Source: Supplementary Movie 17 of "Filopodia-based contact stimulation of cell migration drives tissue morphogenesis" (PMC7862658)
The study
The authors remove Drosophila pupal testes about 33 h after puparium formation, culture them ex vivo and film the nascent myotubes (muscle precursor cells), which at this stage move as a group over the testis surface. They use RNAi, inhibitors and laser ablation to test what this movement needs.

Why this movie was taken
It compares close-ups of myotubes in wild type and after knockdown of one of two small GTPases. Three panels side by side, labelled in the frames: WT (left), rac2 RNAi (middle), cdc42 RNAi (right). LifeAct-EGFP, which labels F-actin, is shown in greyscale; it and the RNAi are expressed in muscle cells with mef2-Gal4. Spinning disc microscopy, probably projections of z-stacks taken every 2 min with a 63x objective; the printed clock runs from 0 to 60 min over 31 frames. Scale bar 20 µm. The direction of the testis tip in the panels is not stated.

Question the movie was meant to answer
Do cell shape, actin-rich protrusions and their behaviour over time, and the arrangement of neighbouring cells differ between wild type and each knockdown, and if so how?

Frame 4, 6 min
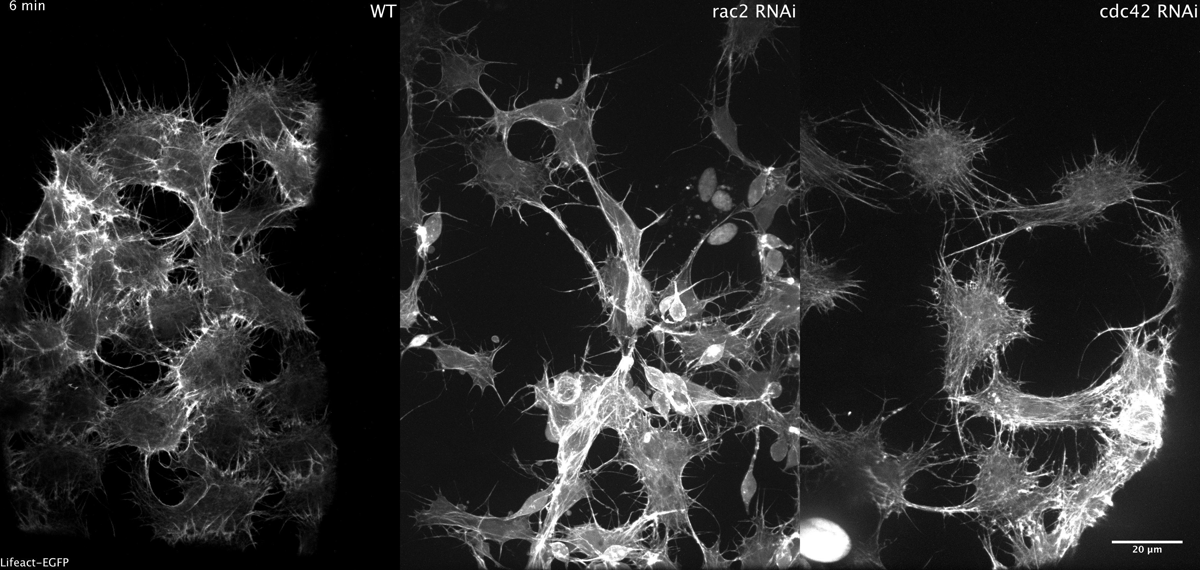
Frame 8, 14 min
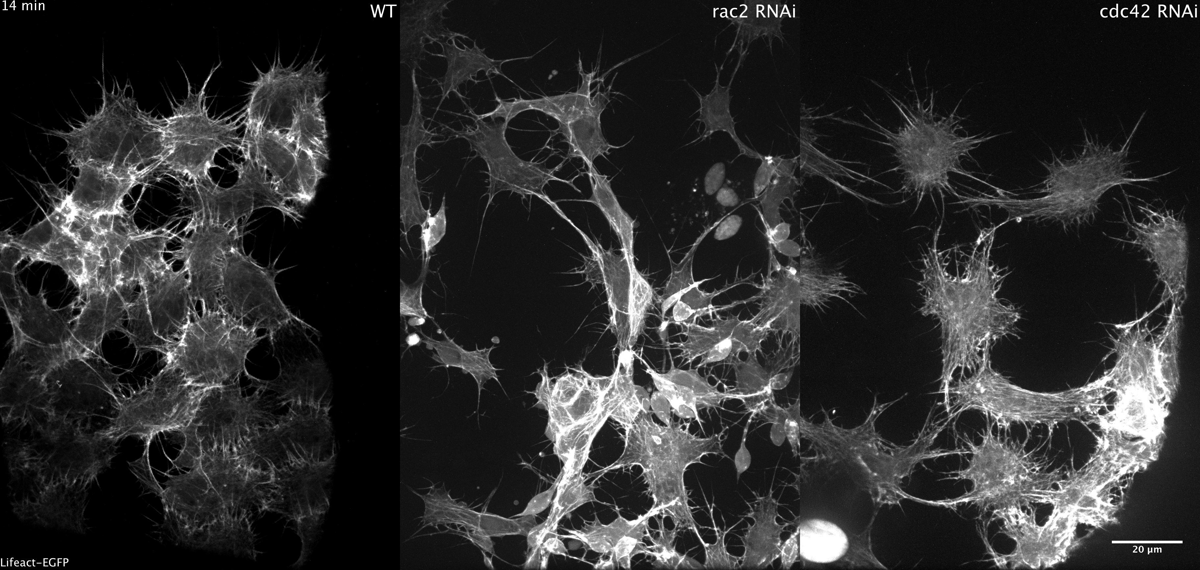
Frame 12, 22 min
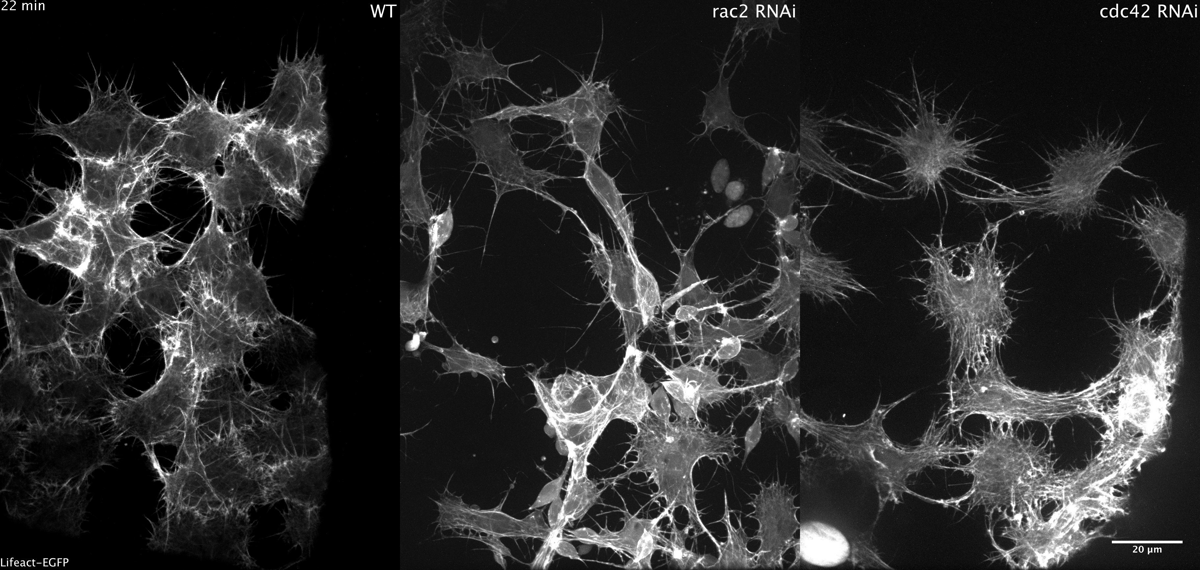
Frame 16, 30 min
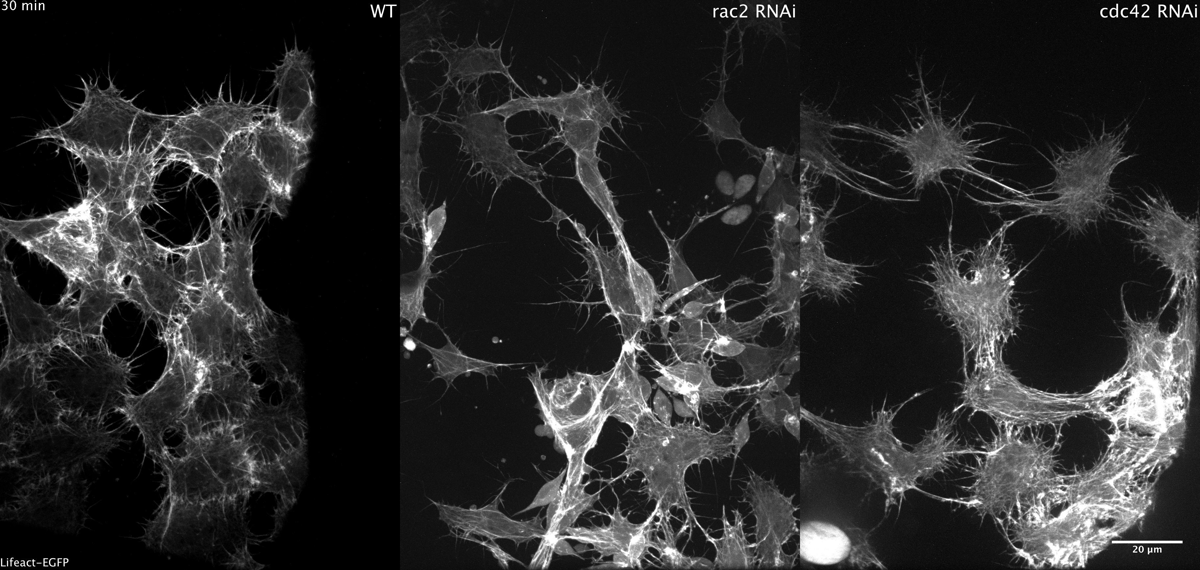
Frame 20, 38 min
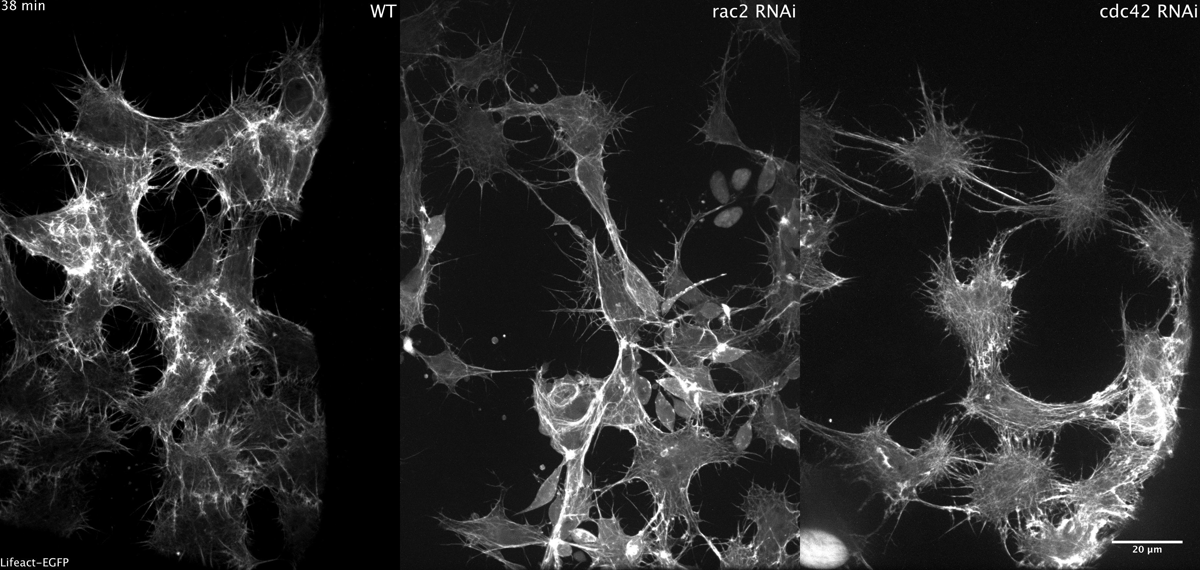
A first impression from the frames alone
Neighbouring gaps in one wild-type sheet have opposite fates, and a smooth actin rim does not predict closure. Seen: the gap beneath the leading cells shrinks to a slit by frame 12 and is then lost. The central gap acquires a smooth actin-lined rim around frames 15-20 and keeps opening, even after filopodia cross it from frame 22. The gap behind it widens and then mostly closes with many filopodia across it. Known: ringed actin edges in other epithelia can act as purse strings. Inference: here the rim may carry tension pulled outward by anchored cells, so each gap could tip either way depending on adhesion against pull. Rolling of the testis could stretch the sheet.

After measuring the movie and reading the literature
Gaps in one muscle-cell sheet close or open
Of five holes followed for an hour in one moving sheet of fly testis muscle cells, two vanished, one widened and then mostly closed, one stayed stable and one more than tripled; whether the actin lining of a hole foretells its fate cannot be told from so few.

What could not be tested comes first. There is no force, myosin or adhesion signal in this panel, no 3D data, and no second sheet in which I managed to measure gaps. Everything measured rests on five holes in one testis.

While young muscle cells crawl over the fly testis, their sheet is full of holes, and neighbouring holes do not share a fate. The hole beneath the leading cells shrinks from 143 µm2 and is gone after frame 12. The central hole is flat for about 20 min, then reaches 397 µm2. The next one back rises from 83 to 211 µm2 at frame 17 and falls to 42. Of two holes I added, one on the left stays stable and one at the rear closes. So of five, three end shrunken or lost, one is stable, one opens. Curvature alone is a poor explanation, because the first hole shrinks in width and height alike and the central one grows in both. Stretching of the organ remains possible.

The claim about the rim does not stand as written. The central hole's edge looks arched from about frame 12, but neither its actin enrichment nor its roundness rises distinctly at frames 15-20. Filaments cross it from the first frame, and its step at frames 11-13 is partly a merger. More important, the three shrinking holes have the higher median rim brightness (1.67, 1.32, 1.26 against 1.22 and 1.15), the brightest-rimmed one closes, and pooled brightness leans toward later shrinkage, rho -0.28. With five holes and mixed signs within holes this proves nothing, but it runs against the title. What is seen is one hole of five opening despite an arched actin edge, within an hour.

The likeliest cause, inferred, is a balance between front cells moving away and neighbours filling or contracting in. Purse-string closure is a serious rival: blocking contractility enlarges gaps (Fig. 7h), and the authors suggest that cable constriction closes them. Their adhesion counts show cable edges almost free of adhesions (Fig. 3k). Their gap curve is an average; single gaps are not followed in what I read.

Movie 3 is the same testis. Mixed fates seem visible by eye in Movies 13 and 1. That gap closure is conditional is known from epithelia (PMC4309897). What is left is a modest description of five holes, which neither overturns nor supports the authors' proposal.

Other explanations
1) Purse-string: cables do drive closure, and B, under outward pull, would close later. About 25%. For: rim order F, A, C above B, E; pooled rho -0.28; blocking Rok or myosin enlarges gaps. Against: B grows for about 40 min with an arched edge; rim brightness does not predict growth consistently within gaps. A 1 h clip cannot exclude later closure.
2) Rolling, curvature or z-projection as main cause, about 10%. For: early sideways shift; dim rear areas fall below threshold. Against: A and B change in both dimensions, and gaps about 100 px apart change oppositely at the same time. Stretching of the organ itself was not tested.
3) Segmentation artefact, under 5% for the fates (three thresholds, visible by eye); more for B's step at frames 11-13 and for rim scores, which saturation, local brightness and filaments affect.

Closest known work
PMC7862658 (source, opened): same tissue, gaps ringed by actin cables, mean gap size, contractility limits gaps. It proposes that cables close gaps and does not follow single gaps. This is the nearest.
PMC4309897 (opened, passages): keratinocyte gaps over non-adhesive patches close by actin cables only below about 150 µm, and MDCK sheets fail at 100 µm. Same principle that gap closure is conditional; differs in being in vitro epithelium with fixed, far larger patches.
PMC5769643 (opened, passages): adult testis muscle holes after cadN, arm, sqh or zip knockdown; no live fate of individual gaps in passages read.
PMC5490010 (abstract only): actomyosin cable limits widening of tunnels within endothelial cells.
PMC4510701 (abstract only): gap geometry governs closure. PMC13469578 (abstract only): persistent holes arise in MDCK monolayers.
Left as new: only the single-gap time courses of 5 gaps in 1 wild-type sheet.

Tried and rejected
First segmentation split gaps at filopodia; replaced. One run returned nothing and was repeated. Gap D at the right edge was dropped because it leaks into the background, so 5 of 6 seeded gaps were scored. Rim brightness, circularity, rim variation and filament fraction: none predicts growth consistently within gaps; between gaps rim brightness leans toward closure. Movie 3 rejected as a repeat: same cells. Tracking in Movies 13 and 1 crashed and was not rerun.

